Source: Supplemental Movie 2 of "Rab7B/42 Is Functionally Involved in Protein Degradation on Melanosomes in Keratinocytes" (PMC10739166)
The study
Keratinocytes take up pigment organelles (melanosomes) made by melanocytes. The authors ask which Rab small GTPases are found near melanosomes in cultured mouse XB2 keratinocytes, and what they do to the melanosomes' proteins.

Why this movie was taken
To follow one Rab and melanosomes together in living cells. The XB2 cells stably express EGFP-Rab7B/42 (green). Melanosomes purified from mouse melan-a melanocytes were pre-labelled with mCherry-M-INK, a melanosome-binding probe (magenta), and incubated with the cells for 2 h before imaging. No knockout or drug is mentioned. Confocal serial sections were taken every 10 min; the printed clock runs from 0 to 330 min. Both panels are 3D (xyz) renderings in red boxes with numbered ticks (units not printed, probably µm). The left panel appears to show a wider field and the right a magnified region; the panels are not labelled, so this is inferred. Supplemental Movie 1 is the xy view.

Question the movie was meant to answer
Where is EGFP-Rab7B/42 relative to the labelled melanosomes, and does this change over time?

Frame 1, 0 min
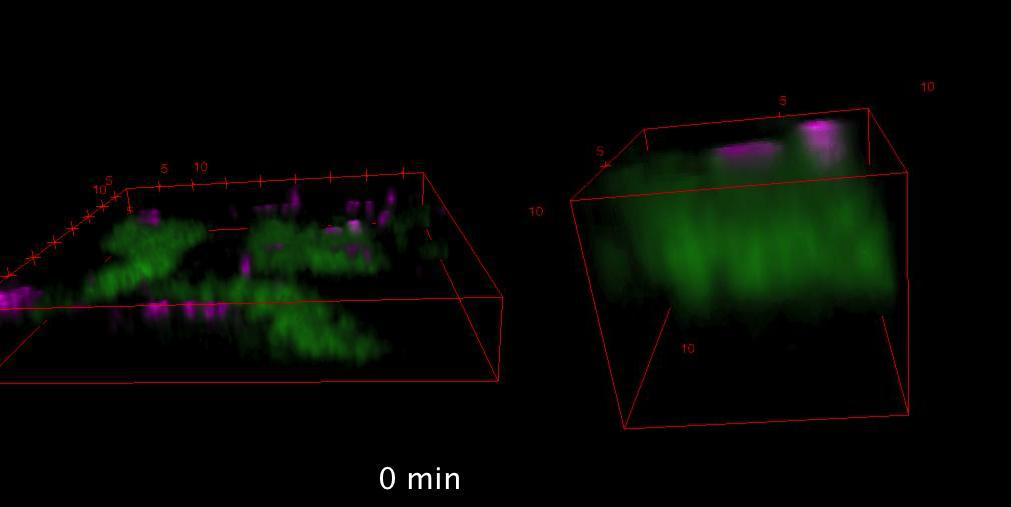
Keratinocytes take up melanosomes made by melanocytes, and the pigment they keep shields their nuclei from ultraviolet light. In the body the donor melanocyte sits nearby; here purified melanosomes, tagged with mCherry-M-INK, were simply added to XB2 cells for 2 h, so each cell must bind them at its surface, engulf them and sort them inside. Rab GTPases guide such sorting: in the GTP-bound state they sit on particular membranes and recruit effectors that drive movement, fusion or maturation. In other cells, Rab7B/42 has been linked to late endosomes, lysosomes and traffic with the Golgi, so it could plausibly act on an engulfed melanosome as it matures towards a degradative compartment. The movie asks whether EGFP-Rab7B/42 comes to melanosomes, and when.

At the start the two are largely apart. EGFP-Rab7B/42 fills much of the cell's depth, with brighter patches that may be endosomal clusters over a cytosolic pool. In the magnified cell, two melanosomes or clumps sit along one face, probably the upper, medium-facing surface, with only a faint fringe of overlap that axial blur could produce. They are probably still attached outside or newly engulfed; without a membrane marker, the frame cannot say which.

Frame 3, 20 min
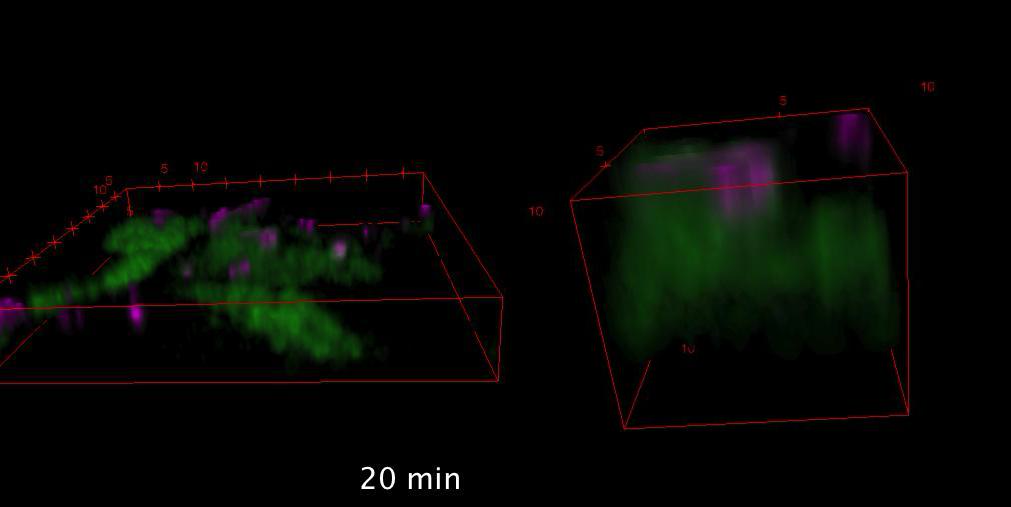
Some melanosomes now lie within the keratinocytes' Rab7B/42-containing layer, as expected if cells are drawing them in, though uptake itself is not resolved. In the magnified region, melanosome signal that sat along the upper face at 0 min now reaches down into the upper part of the EGFP-Rab7B/42 volume, while one melanosome stays apart in a Rab-free space, probably still outside or on a thin edge. Positions change so much between 10 min steps that I cannot be sure these are the same melanosomes. Actin-driven engulfment, or the cell surface rising around them, could explain the shift.

Rab7B/42 itself is dimmer, spread through more depth and split by a gap, more likely from cell reshaping than from recruitment: it does not concentrate around the magnified melanosomes. In the wider field, one melanosome in the rear cell sits on the upper face at 0 min with little Rab7B/42 mixed in, then carries both labels at 10 and 20 min. The companion single-plane view shows both signals in the same optical section beside the nucleus at those two times, so superposition in depth alone does not explain it; it is probably an early Rab-positive melanosome.

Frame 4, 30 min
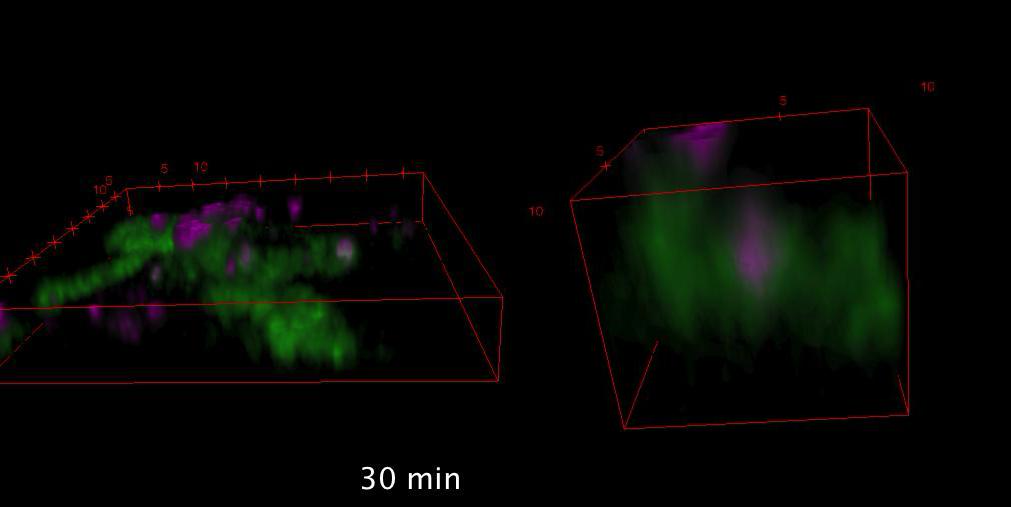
A melanosome now appears to lie inside the keratinocyte's Rab7B/42-containing volume. In the magnified region, one sits near mid-depth with EGFP-Rab7B/42 on both sides, where at 20 min the melanosomes reached only its upper part. If this is one of those melanosomes, engulfment followed by inward transport, perhaps by dynein on microtubules, could carry it this far in 10 min; a sideways shift in the tilted view or a change in cell shape could look the same. Rab7B/42 is no brighter around it than nearby, so this shows entry into the Rab-rich region rather than recruitment.

Other melanosomes remain at the upper face, and a larger cluster now lies over the rear cells, probably surface-bound cargo gathering or settling there. The rear cell's double-labelled spot persists and stays compact and bright in both labels. A fourth consecutive appearance makes chance superposition less likely, and makes it the best candidate for a Rab7B/42-positive melanosome so far.

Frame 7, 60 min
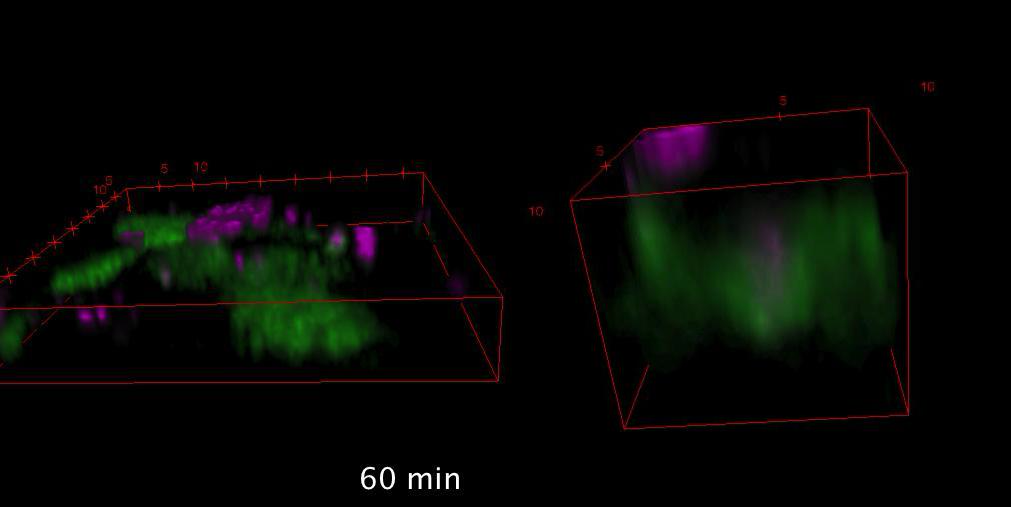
The engulfed melanosome may now be gaining Rab7B/42 around it. In the magnified cell it stays within the Rab-containing layer for the whole half hour, so the inward shift has paused. EGFP-Rab7B/42 appears along one side by 40 min, flanks it by 50 min, and by 60 min lies beside and below it, brightest at its lower end. The gain is still small: in the companion single-plane view the surrounding Rab signal is about 1.3 times the local cytoplasm at 60 min, only just above its patchiness. Rab-positive late endosomes or lysosomes could be docking there, or active Rab7B/42 could be loading onto its membrane.

The melanosome's M-INK signal pales in this tilted view but changes little in the single plane, so position or overlap explains the fade better than probe loss.

The upper-face cluster still lacks clear Rab7B/42, as does a melanosome clump that turns up beside the rear cell, consistent with Rab7B/42 joining only internalised cargo. The rear double-labelled melanosome looks mostly M-INK-positive at 40 min here, yet the single plane shows both labels on one compact body at the nuclear edge from 40 to 60 min. It is therefore probably a second melanosome carrying Rab7B/42, and further ahead than the magnified one.

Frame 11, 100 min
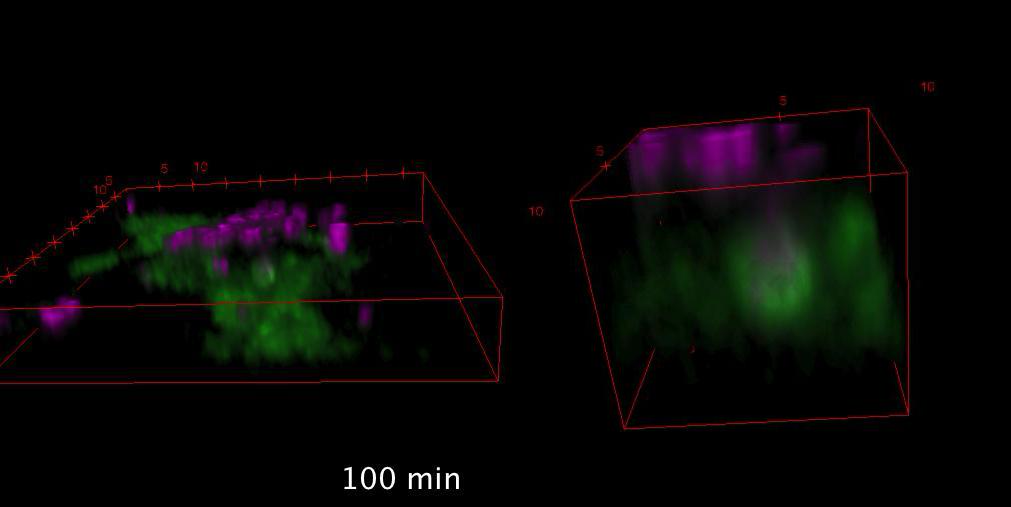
The keratinocyte now appears to concentrate Rab7B/42 around the engulfed melanosome. EGFP-Rab7B/42 flanks it closely on both sides by 80-90 min, and by 100 min forms a bright cup around its sides and lower end. In the companion single-plane view this is a ring about 1.5 times as bright as the local cytoplasm, which itself hardly changes, so a general rise in signal cannot explain it. Cytosolic Rab7B/42 could be activated and loaded onto the enclosing membrane, or Rab-positive late endosomes or lysosomes could gather and fuse there; a dense endosome cluster pressed against it would look similar. The build-up takes tens of minutes, more like progressive maturation than a single fusion.

M-INK stays distinct at 70-90 min; its weaker, mixed signal at 100 min goes with the Rab7B/42 that now overlaps it and does not show degradation.

More melanosomes spread across the upper face, still without a Rab7B/42 coat, so proximity to the cell is not enough for recruitment. The rear double-labelled melanosome is visible at 70 and 90 min and is crowded by an uncoated clump at 100 min, but the single plane still shows it at the nuclear edge with both labels. Two melanosomes in this cell therefore now carry Rab7B/42.

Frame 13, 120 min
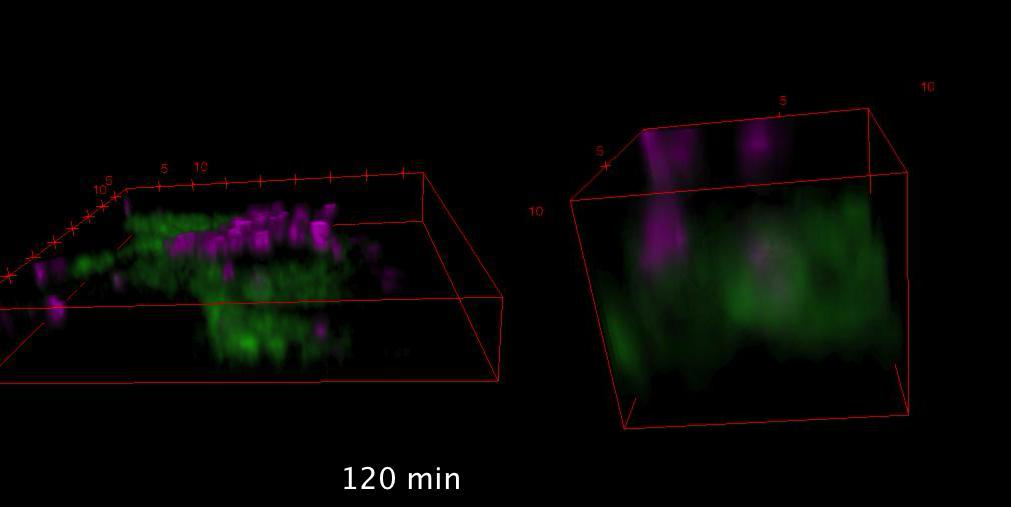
The keratinocyte keeps Rab7B/42 around the engulfed melanosome, but the sharp cup of 100 min does not last. By 110 min EGFP-Rab7B/42 forms a broader halo mixed with M-INK, and by 120 min it is dimmer, brightest along one lower flank. The companion single-plane view also shows the ring weakening, from about 1.5 to 1.3 times the local cytoplasm, so the loosening is not only a matter of viewing angle. Rab7B/42 may be cycling off the membrane after GTP hydrolysis, or clustered Rab-positive endosomes may be dispersing. So the steady build-up I described at 100 min now looks more like fluctuating enrichment. M-INK is still present, so the label has not been lost.

The rear double-labelled melanosome does the opposite. At 110 min it stands out beside the upper cluster, bright in both labels, and in the single plane its Rab7B/42 rises to about 1.5 times the cytoplasm by 120 min. The two melanosomes thus gain Rab7B/42 on different schedules, as expected if each compartment matures separately.

Other melanosomes may be starting the same route. Two reach down to the top of the Rab-containing layer at 110 min, and a column of signal there still extends up towards the surface at 120 min. They lack a Rab7B/42 coat, which fits surface-bound or newly engulfed cargo.

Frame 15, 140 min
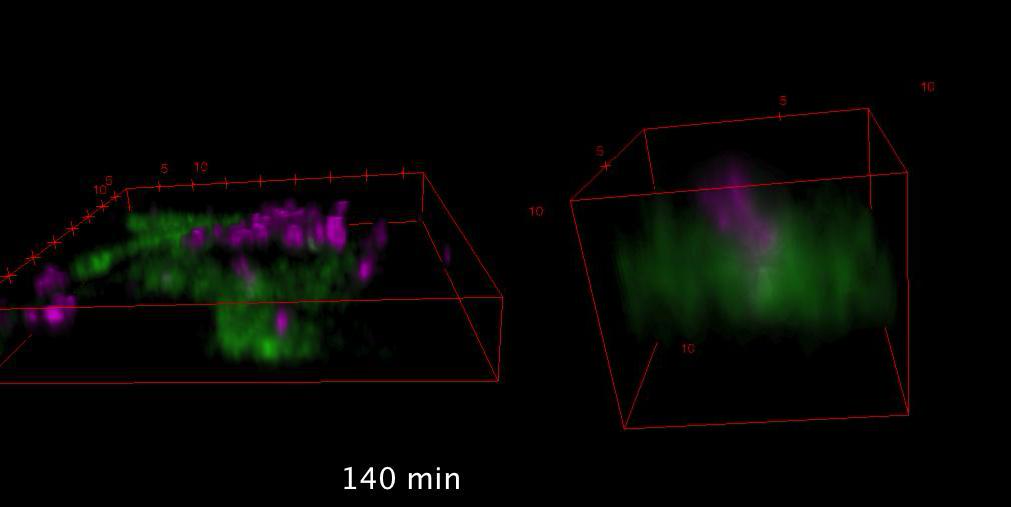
The keratinocyte may be bringing further melanosomes towards the compartment where Rab7B/42 gathers. The melanosomes that reached into the Rab-containing layer at 120 min lie only at its top at 130 min, but by 140 min a slanting chain of M-INK signal runs from above the cell to mid-depth, ending at a spot with both labels. New cargo could be moving inward along the engulfed melanosome's route, or melanosomes at different depths may simply line up in this tilted view.

Rab7B/42 regains a bright focus just below the engulfed melanosome at 130 min and overlaps its M-INK at 140 min; the companion single plane also shows Rab7B/42 within the M-INK area then, so the overlap is not only axial blur. This supports repeated, fluctuating association, perhaps with Rab-positive endosomes docking and leaving. The chain's upper part still lacks Rab7B/42. The second Rab-positive melanosome persists at the nuclear edge, just below the upper cluster.

In the front cell, an uncoated melanosome moves steadily from outside one edge at 110 min to over the Rab-rich region at 140 min. Such even sideways travel fits a melanosome carried over or beneath the cell at least as well as one inside it, so its lack of a coat says little about engulfed cargo.

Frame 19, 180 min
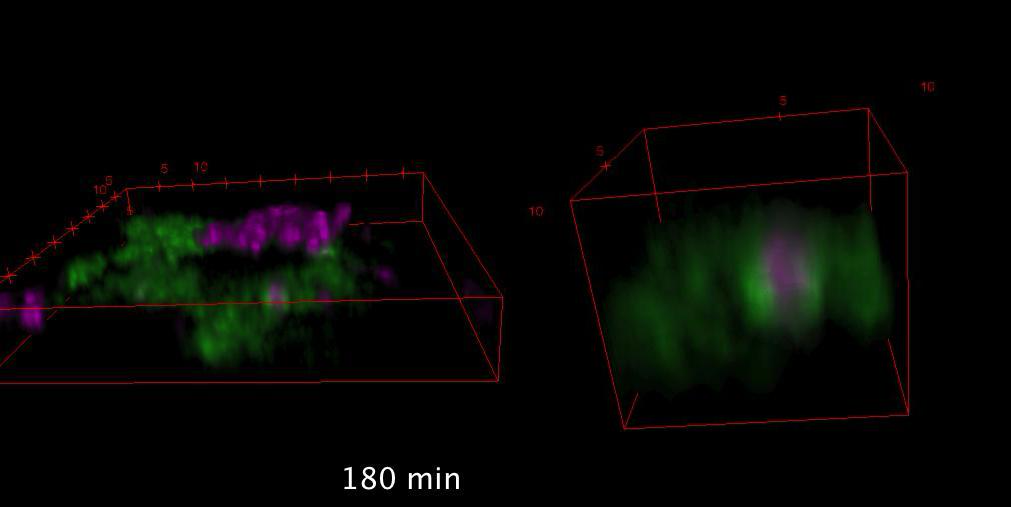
The keratinocyte now appears to hold the deep melanosome in a more stable Rab7B/42-rich compartment. EGFP-Rab7B/42 gathers on both sides of the M-INK signal at 150 min, forms two distinct walls by 160 min, and surrounds its sides and lower end through 170-180 min. In the companion single plane it is a ring about 1.5 times the local cytoplasm throughout. Rab signal flanking a M-INK core fits Rab7B/42 on the enclosing membrane better than mixing inside it, though closely docked late endosomes or lysosomes could look the same. M-INK is still distinct at 180 min, so Rab7B/42 enrichment has not brought visible loss of the probe.

The chain at 140 min was probably not an inward stream: its upper melanosome separates, sits above the cell at 160 min without Rab7B/42, then leaves the magnified view.

The second melanosome, just under the upper cluster's edge, keeps its Rab7B/42 and reaches about 1.7 times the cytoplasm, so sustained enrichment is not unique to the magnified one. The large cluster gathering around it over the nuclear region still lacks a coat.

The front cell's melanosome has now crossed the whole cell, from one edge to the other, and is very faint just outside it at 180 min, still uncoated. It probably passed over or beneath the cell rather than being engulfed.

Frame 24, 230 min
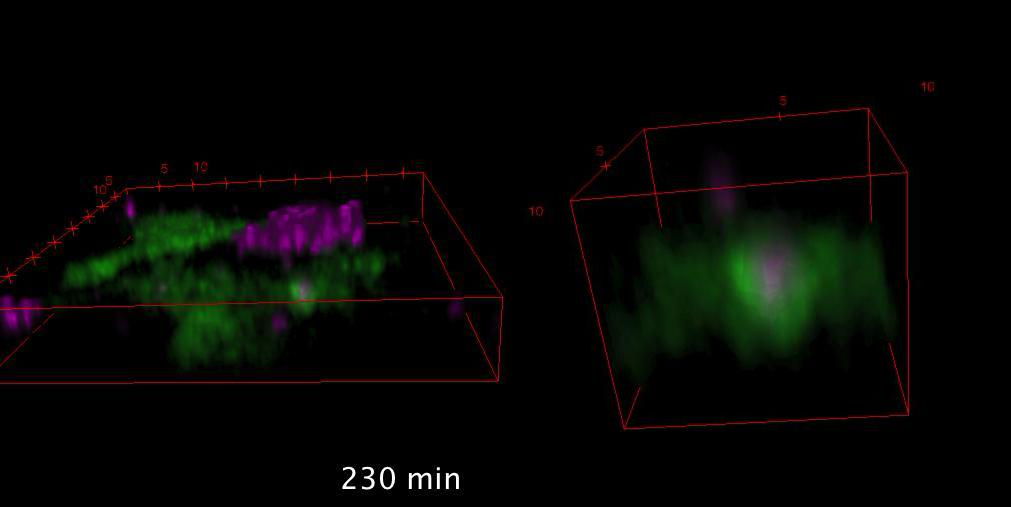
The keratinocyte now holds the engulfed melanosome in a lasting Rab7B/42-rich compartment. EGFP-Rab7B/42 flanks the M-INK core at every time point from 180 to 230 min and often closes beneath it as a cup, clearest at 210 min; the companion single plane shows the ring strengthening to about 1.9 times the local cytoplasm at 190 min. With the walls seen from 150 min, the association has lasted about 80 min, too long for a brief docking. The brighter side changes, so Rab7B/42 may still be exchanging on the enclosing membrane, or Rab-positive late endosomes or lysosomes may be docking and leaving around it; view angle could add to this.

The M-INK core looks mixed with Rab7B/42 at 230 min but has not weakened, so I do not read this as breakdown. M-INK binds melanin itself (PMC7697890), so melanosome proteins could already be changing unseen.

The second melanosome keeps a similar Rab7B/42 coat at the nuclear edge. The large upper cluster around it, a melanosome above the magnified cell from 200 min, and one below the Rab-rich region near the front cell all lack a coat. The cluster lies over the nuclear region, where engulfed pigment also collects as a cap in skin keratinocytes (PMC10379423), so I cannot assume it is still outside. Enrichment is selective, but the reason is open.

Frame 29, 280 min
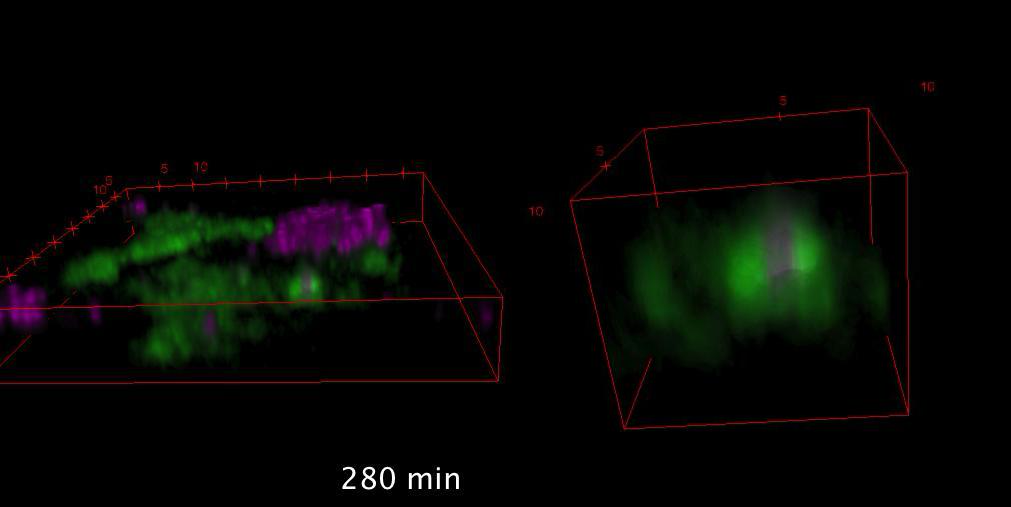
The keratinocyte keeps Rab7B/42 concentrated at the engulfed melanosome, now for about 130 min since 150 min, but the coat rearranges. EGFP-Rab7B/42 flanks the M-INK core at 240 min, gathers mostly on one side at 250-260 min, then forms two distinct walls again at 270-280 min. In the companion single plane an uneven ring encloses the core throughout, thickest on one side at 260 min, and reaches about twice the local cytoplasm by 280 min while the cytoplasm itself stays level. Large Rab-positive endosomes or lysosomes docking and shifting around the compartment fit this lopsided phase better than a fixed, even coat, though rotation of an uneven coat could also explain it.

M-INK looks paler at 280 min here but is steady in the single plane, so the probe has not been lost. The melanosome above the cell fades from view by 280 min; fusion with the core is not shown.

The flanked spot now prominent in the wider field is this same melanosome, but the double-labelled one seen early in the movie is not. That second melanosome stays at the nuclear edge with its own Rab7B/42 coat, so the association has at least two examples in this cell. Most of the upper cluster and another melanosome that has drifted over the front cell remain uncoated.

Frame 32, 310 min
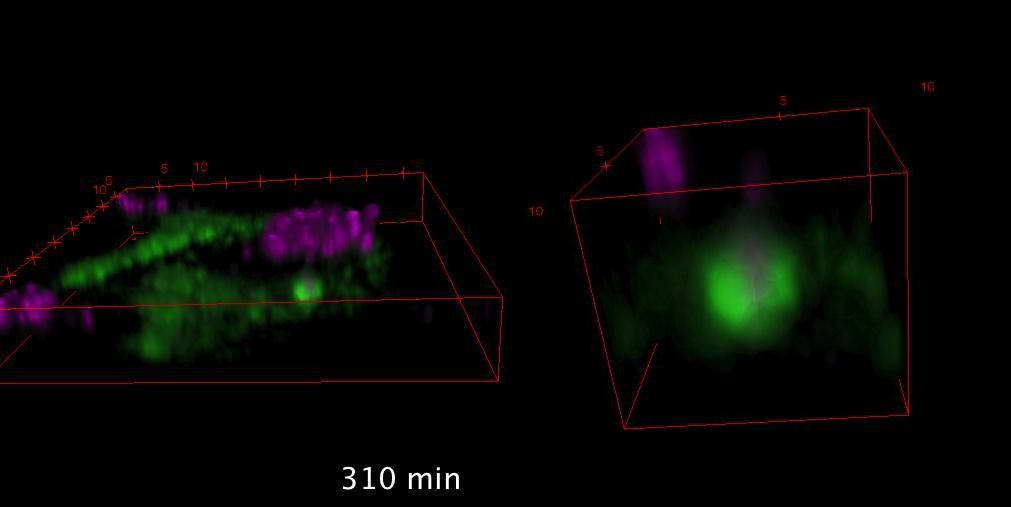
The keratinocyte gathers Rab7B/42 into a tighter, brighter compartment at the engulfed melanosome, now about 160 min after the walls appeared at 150 min. At 290 min EGFP-Rab7B/42 still forms two separate walls beside a distinct M-INK core; by 300 min they join beneath it, and the cup remains compact at 310 min while the nearby cytoplasm stays dim. Rab-positive late endosomes or lysosomes may have fused with the compartment or packed closely around it, or more Rab7B/42 may have been loaded onto its membrane. Rotation of an uneven coat could also close the gap, and earlier cups loosened again.

The M-INK core pales as the cup closes, possibly because Rab7B/42 signal overlaps it in this view, so degradation remains unproven.

Melanosomes appearing above the magnified cell have no coat. The front cell's uncoated melanosome persists to 300 min and is gone at 310 min, probably by moving rather than maturing, so enrichment stays selective.

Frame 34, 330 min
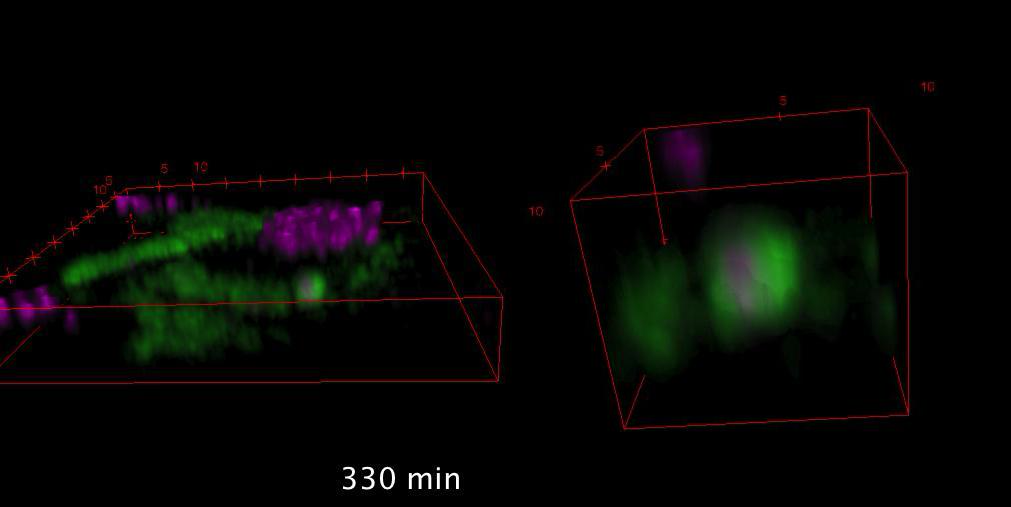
The keratinocyte keeps Rab7B/42 at the engulfed melanosome to the end of the movie, about 180 min after the walls appeared, but the tight cup of 300-310 min opens again. EGFP-Rab7B/42 shifts to the melanosome's lower flank on the opposite side at 320 min. By 330 min it forms a bright wall there and a thinner one across the M-INK core, so the closing I described at 310 min was not a lasting step. The companion single plane shows the same at 330 min: M-INK lies to one side, with a broad Rab-rich lobe against it, still about 1.9 times the local cytoplasm. Rab-positive late endosomes or lysosomes probably dock and move around a long-lived compartment, or Rab7B/42 exchanges on its membrane; rotation of an uneven coat could add to it.

M-INK pales at 320 min and is distinct again at 330 min, so the probe persists. Because M-INK binds melanin (PMC7697890), this shows pigment surviving; breakdown of melanosome proteins, which Rab7B/42 may promote, cannot be tested here.

Most of the upper cluster and the melanosome above the magnified cell remain uncoated, while the second melanosome still carries Rab7B/42 at the nuclear edge. Selective enrichment on some internalised melanosomes is therefore the best reading, resting on two clearly followed examples in one cell.

